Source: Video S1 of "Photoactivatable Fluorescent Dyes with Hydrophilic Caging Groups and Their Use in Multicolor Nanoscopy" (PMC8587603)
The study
The authors make fluorescent dyes that are kept dark by water-soluble caging groups, which UV light removes, and test them for labelling and super-resolution imaging in fixed and living cells.

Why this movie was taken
It is part of the live-cell tests of the dyes. Living human U2OS cells stably express vimentin (an intermediate filament protein) fused to HaloTag. The label is HCage 620-Halo, a caged HaloTag ligand that UV light converts to the dye 620SiR-Halo; it was photoactivated to label the cells. Red shows fluorescence of the uncaged dye. The same field is shown twice: confocal on the left, STED (a higher-resolution method) on the right. Scale bar 5 µm, so each panel is about 30 µm wide. No clock is printed, and the frame interval and the time since UV activation are not given in the text available.

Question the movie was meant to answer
What can be seen of the labelled vimentin over time in living cells, in confocal and in STED?

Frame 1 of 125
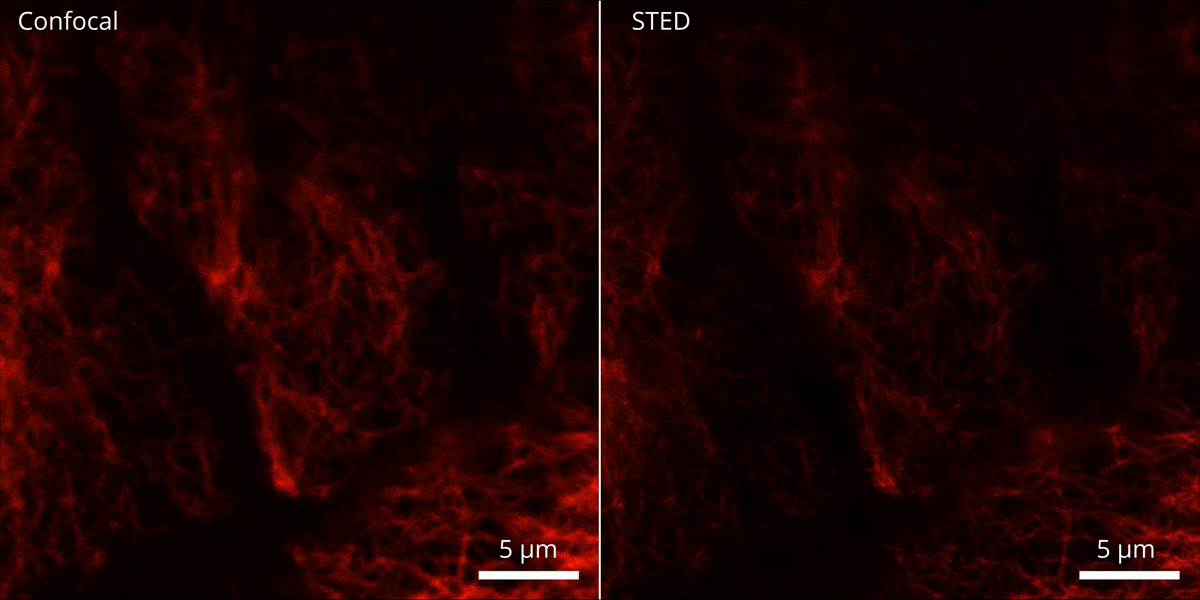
These U2OS cells carry a cage of vimentin, an intermediate filament that helps them resist stretch and position their organelles. In other work, vimentin forms non-polar filaments about 10 nm thick that exchange subunits and can be severed and rejoined, while kinesin-1 and dynein move them along microtubules [PMC12989643]; in U2OS cells their movements are also coupled to actin [PMC12127793]. The network can therefore be remodelled without being disassembled. The charged cage should keep the ligand out of cells, so the signal probably comes from dye that was uncaged in the medium, crossed the membrane and bound HaloTag covalently. It reports vimentin labelled so far, not all of it. The movie tests how well this network can be followed in living cells.

At the start, the vimentin is assembled: curved, interlaced strands form open meshes, with little diffuse haze that would suggest a large soluble pool. Signal is dense at the lower right, sparse elsewhere, and gathers into compact bundles at a few nodes and at one tapered tip. This unevenness may partly be uneven labelling. Dark lanes separating the meshes are probably borders between neighbouring cells or their extensions, though vimentin-poor cytoplasm is possible without a membrane marker. STED separates strands that confocal merges, especially in the dense mesh, but even these may be bundles of several filaments. Motion cannot yet be judged.

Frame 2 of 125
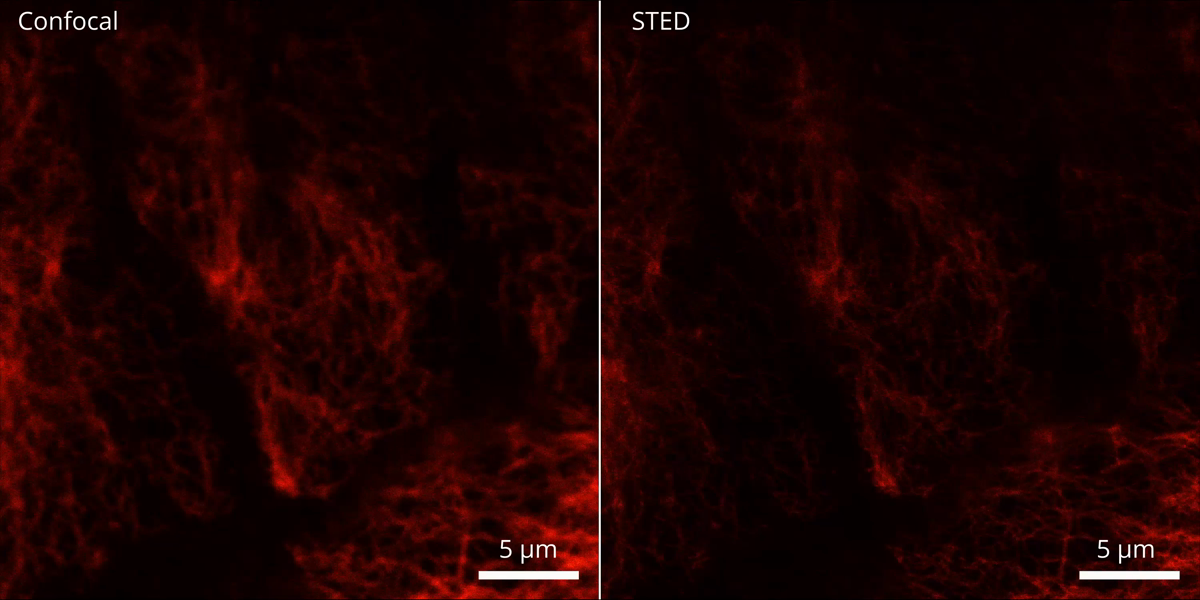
The vimentin network shows no change between these two frames: the tapered bundle, the compact node above it, the open loops beside it and the dense mesh of the neighbouring area match strand for strand in both confocal and STED, down to the grain of the signal. A fresh scan of living cells would carry new photon noise and small filament displacements, so this is most likely one acquired image shown twice.

The match therefore says nothing about how firmly the strands are held by their neighbours, or whether labelled filaments are still gaining dye. With the frame interval unknown, filament movement can only be judged once a new image appears.

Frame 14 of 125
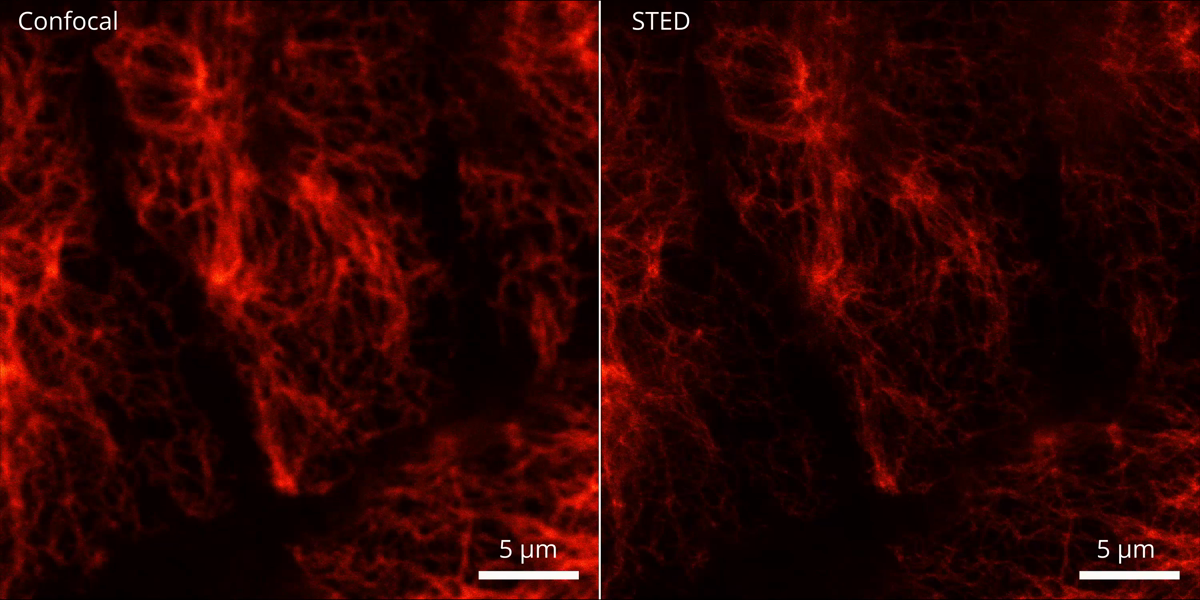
Vimentin filaments are rapidly gaining fluorescent label: signal rises about 1.7-fold in one step, the same in confocal and STED. Familiar strands brighten in place, so the filaments were already there and new assembly is unlikely. The most likely source is uncaged 620SiR-Halo still entering the cells and binding HaloTag. In another movie from this study, dye uncaged outside vimentin-HaloTag cells stains them gradually over minutes. Further uncaging remains possible.

The gain falls smoothly from about threefold at the upper edge, where the ring-like mesh and much of the upper-right network emerge from near darkness, to about 1.1-fold at the lower edge, and the lower-right mesh gains about 15%. It ignores cell borders and hardly varies across the field, so it is not a difference between cells. Later lines of a slow first scan would have had more time to label, or dye may have reached the lower side first.

The earlier contrast between dense and sparse regions therefore largely reflected incomplete labelling rather than vimentin abundance. The main node, tapered tip and adjoining loops keep their positions, so the scaffold holds while finer strands shift slightly. The dark lanes stay dark as neighbours brighten, which strengthens the case for vimentin-poor zones or cell borders.

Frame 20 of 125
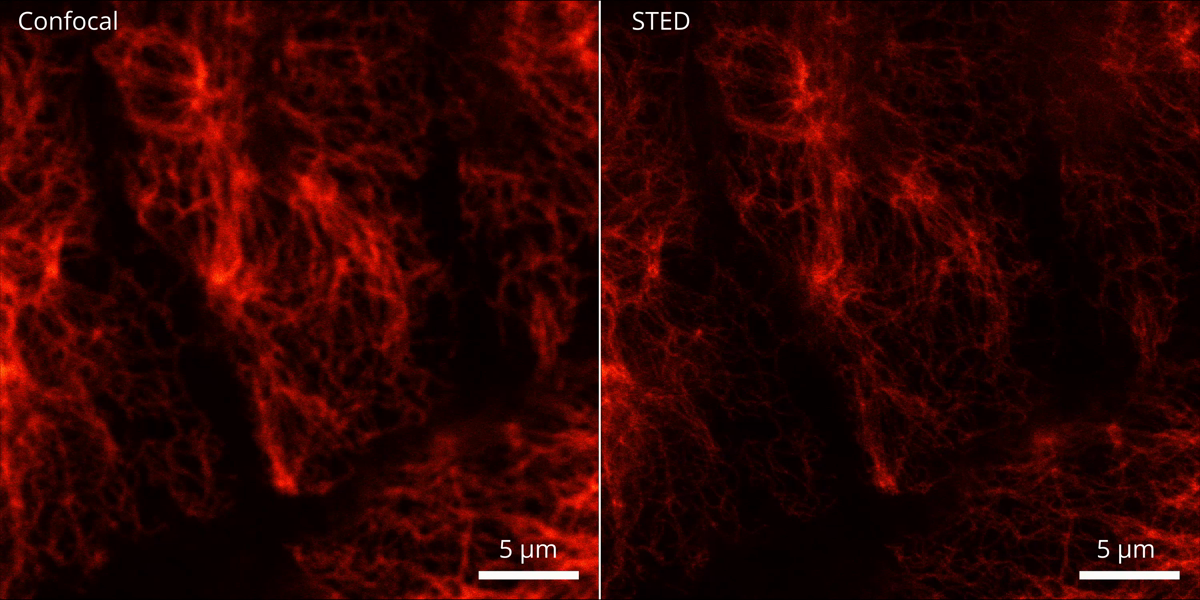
The vimentin network shows no change over these six frames. The ring-like mesh, the main node, the tapered tip and the arc of strands beside the node match strand for strand in confocal and STED, with signal steady to within about 1%. Only slight changes in picture graininess separate the frames, as expected from video compression of one held image.

The steady signal is therefore no evidence that labelling has stopped or is balanced by dye loss, and nothing indicates bleaching or filament disassembly. It also leaves open how firmly the nodes and the loops between them are linked, because no new moment in the cell has been sampled. Without the frame interval, the rate of remodelling remains unknown.

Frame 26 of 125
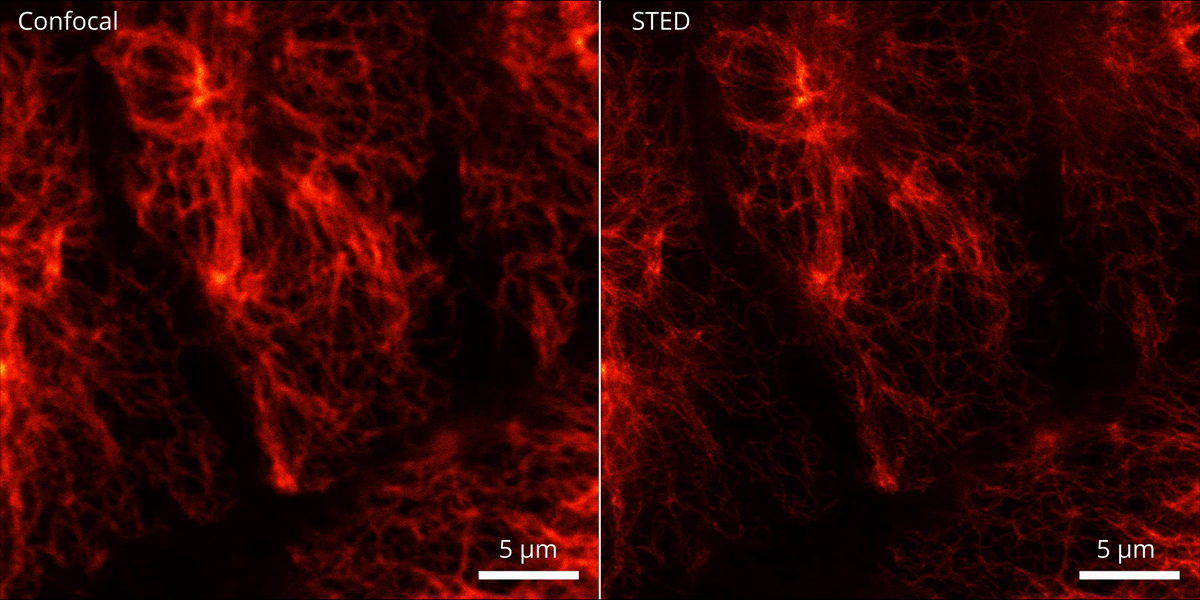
Vimentin filaments continue to gain label, but more slowly: signal rises about 13% in this new image, after the 1.7-fold step before it. The ring-like mesh, the main node, the bundle joining them and the left-hand strands brighten in place. The gain again grades from about 25% along the upper edge to almost none at the lower edge, where the lower-right mesh holds steady in confocal and loses about 3% in STED. This looks like the same labelling approaching completion, first in the lower part of the field. Mild bleaching may already offset the last gain there. Nothing here requires new assembly, and a focus change would not explain the repeated gradient.

Fine strands seem more mobile than the thick ones. The small forked link beside the central bundle persists, but thin loops in the sparser left-hand mesh change outline. They probably bend, slide or leave the focal plane, perhaps pulled by motors or actin flow, while bundled, cross-linked strands resist. Filament breakage or disassembly cannot be inferred from this.

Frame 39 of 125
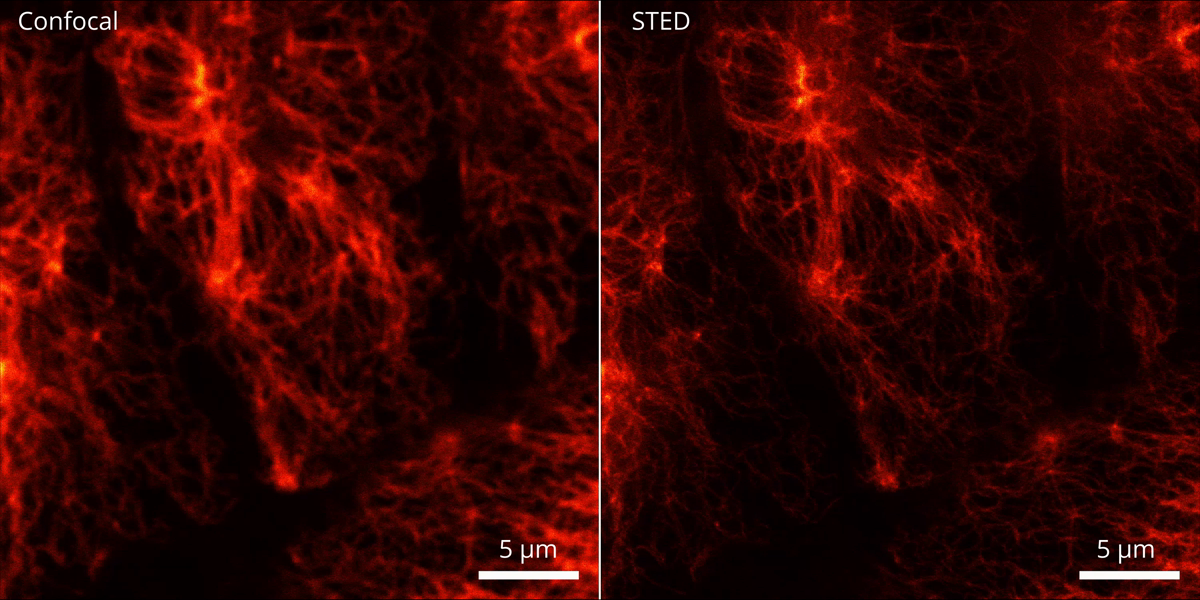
Labelling has nearly levelled off and vimentin is now remodelling locally within a persistent scaffold. Signal rises only about 3% overall, mostly in the upper field. The ring-like mesh and main node hold their places, while strands above the node look more clearly parallel and those leading to the tip thin out around a wider gap. Filaments are probably shifting sideways or separating under motor or actin-driven forces, although a small change in cell height could also expose gaps.

Along the upper border of the lower-right mesh, vimentin gathers into two compact foci, each about a quarter to a third brighter than before although the mesh as a whole is steady. Meanwhile the edge of that mesh facing the tapered tip loses about an eighth of its signal, more than bleaching would take here. Filaments may be drawing back from the border and collecting at anchor points, but movement into and out of focus could contribute.

In the left-hand cell, the sparse loops change outline and dim only by about 3%. A spot already present there brightens and rounds up almost in place, in both confocal and STED. It could be a filament junction, a crossing or a particle. Disassembly is not shown.

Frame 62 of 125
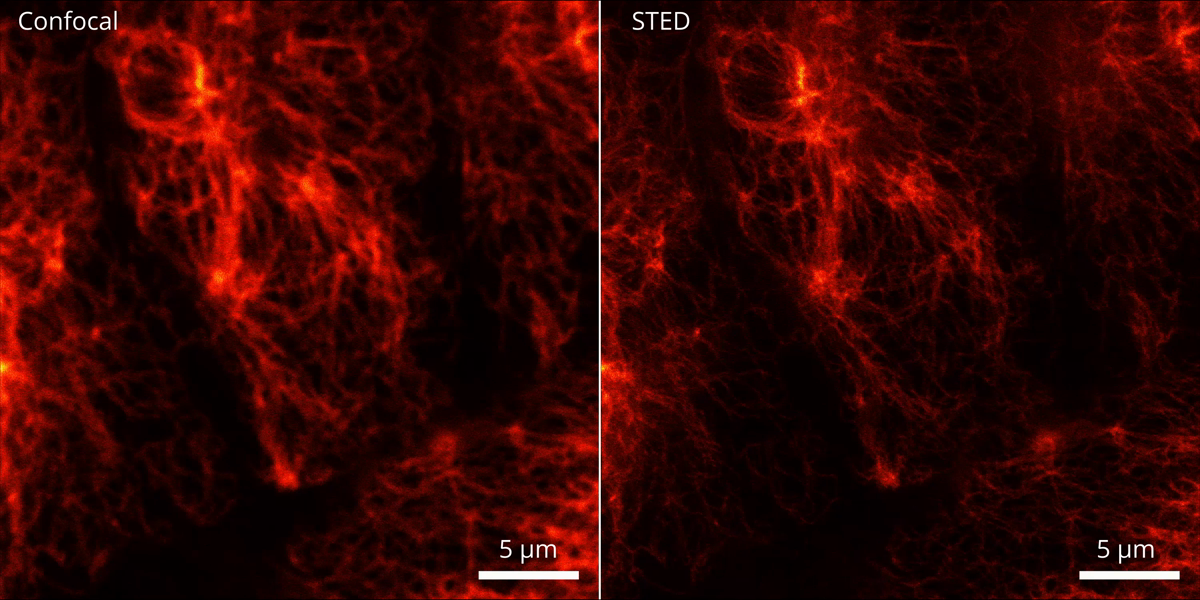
The vimentin scaffold rearranges locally again, in one step between frames 50 and 51, with no change before or after. Near-identical frames on either side show that the movie holds each acquired image for several frames, so the abrupt step reflects sampling rather than a sudden event in the cell.

Across that step, the forked link beside the central bundle gains a side connection and forms small extra loops, and strands between the main node and the tip separate more distinctly. The ring-like mesh keeps its outline and strands still cross its interior, though in a different pattern. The node and thick bundle stay put, so fine filaments are probably sliding and bending between lasting junctions under motor or actin forces, with a small focal shift possible. The tip creeps about 50 nm toward the main node, although the field as a whole does not drift, so it is not rigidly fixed.

Signal falls for the first time, by about 2%, so bleaching probably now outweighs labelling. The compact spot in the left-hand cell persists nearly in place, so it is more likely a lasting filament junction or particle than noise.

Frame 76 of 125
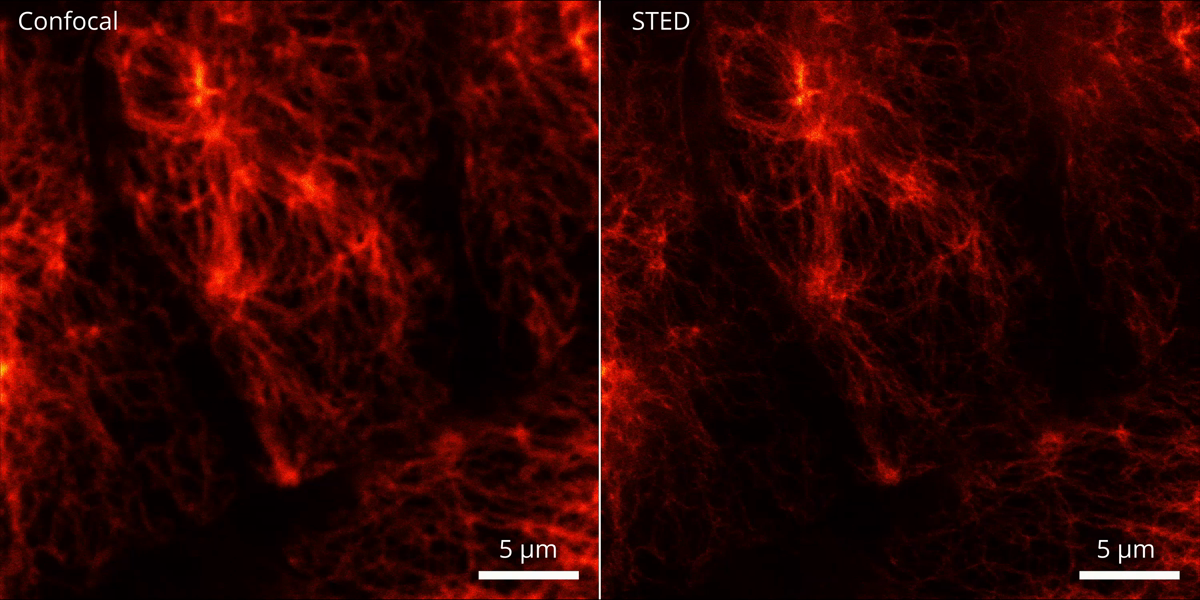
The vimentin scaffold remodels in two small steps, at frames 63–64 and 75–76, and the frames between are near-identical. This confirms held images, one new image every 12 to 13 frames.

The main node loosens from a compact focus into a broader tangle, mainly at the second step, while strands on the right flank gather into a clearer Y-shaped junction, visible from the first. Filaments are probably sliding and regrouping under motor or actin-driven forces, with bundles loosening in one place and forming in another. The small extra loops beside the central bundle disappear, leaving a simple cross-link, while the ring, bundle and tip persist.

In the left-hand cell, the lone compact spot gains a neighbour about 0.6 µm away. It emerges at the first step and sharpens at the second, from a part of the mesh that was already labelled. Filaments there have probably gathered into a second focus or come into the focal plane, whereas division of the first spot is unlikely, because that spot keeps its place and brightness relative to its surroundings. Signal falls about 5% at each step over most of the field, consistent with bleaching and without proving filament loss.

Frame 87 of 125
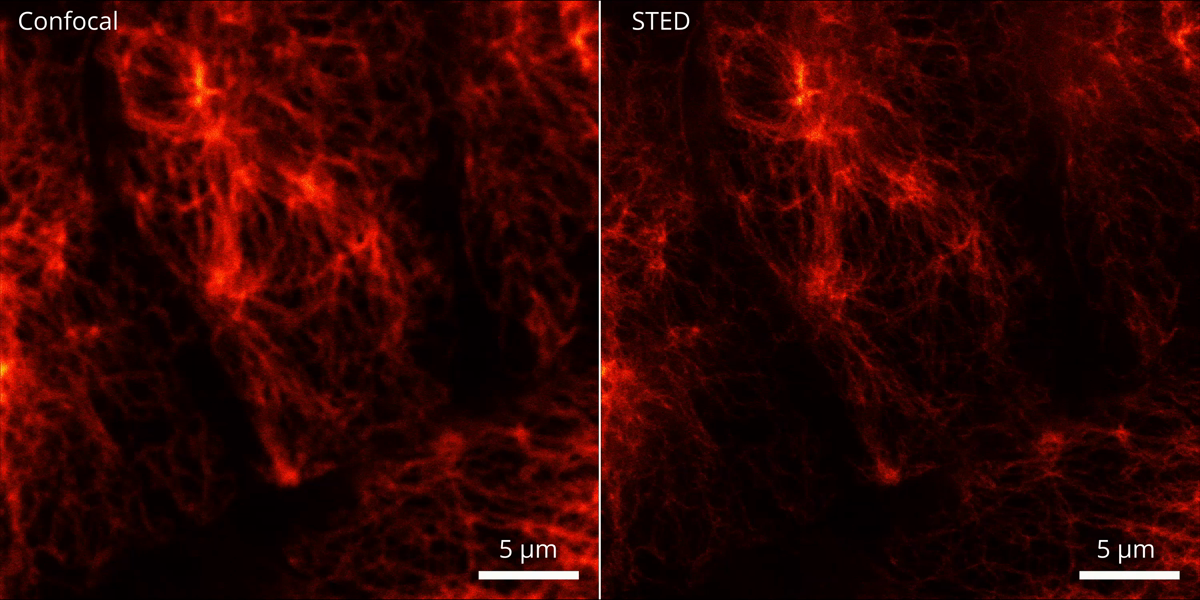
The vimentin network shows no visible change over these eleven frames. The loosened main node, the Y-shaped junction on the right flank, the tapered tip and the paired spots in the left-hand cell match strand for strand in both confocal and STED, and the signal neither rises nor falls. Fine, entangled filaments in a living cell would be expected to shift a little, and a new scan would carry new photon noise, so this is most likely still the image that appeared at frame 76.

The interval therefore says nothing about whether the scaffold has stabilised, whether dye loss continues, or whether the paired spots last. It fits the spacing of one new image every 12 to 13 frames. The abrupt steps seen earlier probably sample filament movement that is continuous in the cell, rather than bursts of remodelling separated by rest.

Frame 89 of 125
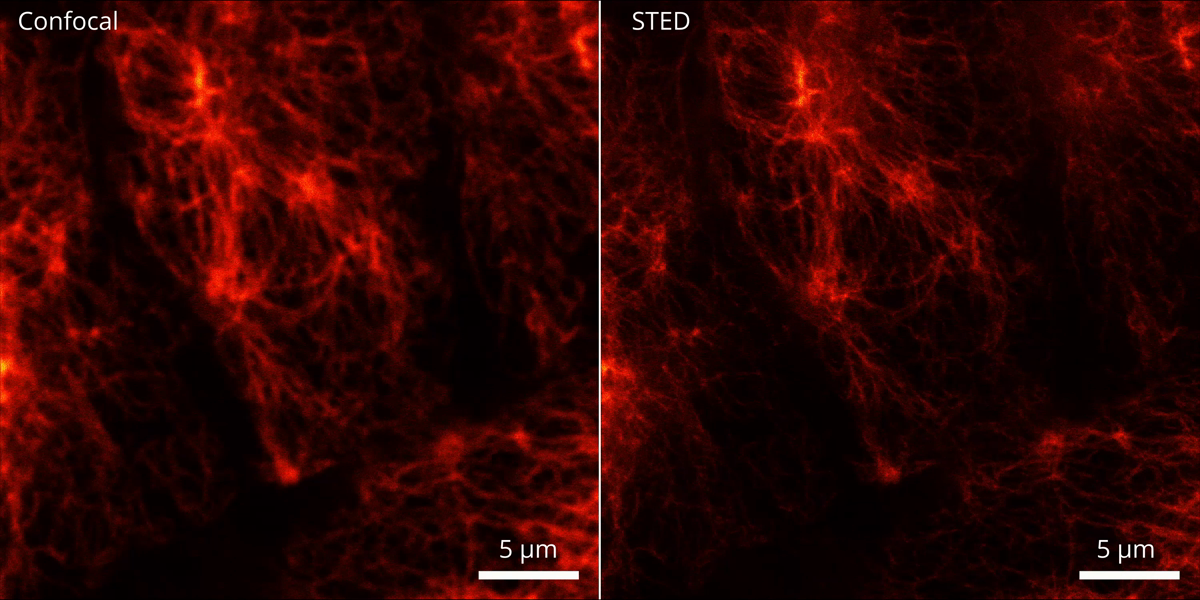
The vimentin scaffold remodels again as a new image appears between frames 88 and 89. The central bundle separates into clearer parallel strands, and a small gap opens within the main node, continuing the loosening seen at frame 76. Below it, strands draw together near the neck: two neighbours there come from about 0.35 to 0.25 µm apart, so the branched fan leading toward the tip starts from a narrower stem. On the right flank, the Y-shaped junction loses its form as a dark cleft parts its diagonal arm from a streak beside it, so that arrangement was short-lived. Filaments are probably sliding and re-bundling under motor or actin-driven forces between lasting junctions. A slight focal shift could also sharpen the gaps, but would less easily explain the changed branching.

The tip has crept about 0.2 µm up the field since the first images, while the main node barely moved, so the tip is being slowly drawn in rather than held. The paired spots in the left-hand cell remain about 0.6 µm apart in this new image, so the pair is probably real rather than a one-image fluctuation. Fluorescence falls about 5% across the field, consistent with mild bleaching.

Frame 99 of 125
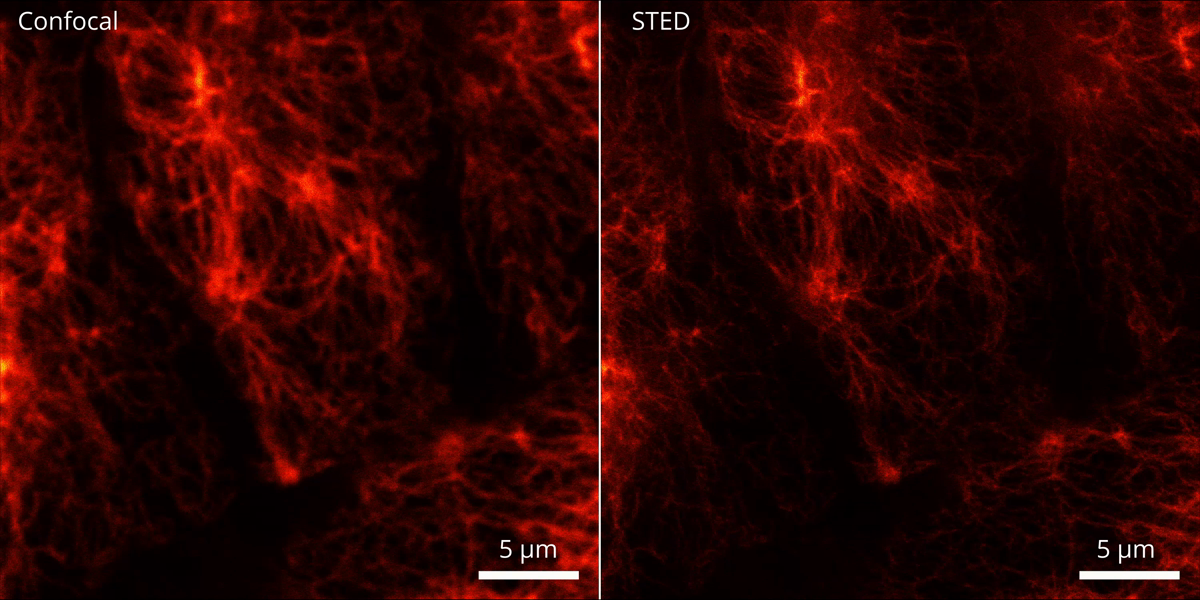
The vimentin network shows no visible change over these ten frames. The split central bundle, the gap in the main node, the branched fan leading to the tip and the streak on the right flank all match strand for strand in both confocal and STED. This is most likely still the image that appeared at frame 89, so it cannot show whether these are lasting arrangements, or whether the slight fluorescence loss continues.

The held image does help with the paired spots in the left-hand cell. In STED, faint strands radiate from both and reach toward the surrounding mesh, so the spots are more likely small junctions where fine filaments converge than free particles. This supports the idea that filaments gathered into a second focus or came into the focal plane, though strands merely crossing at different heights could look similar.

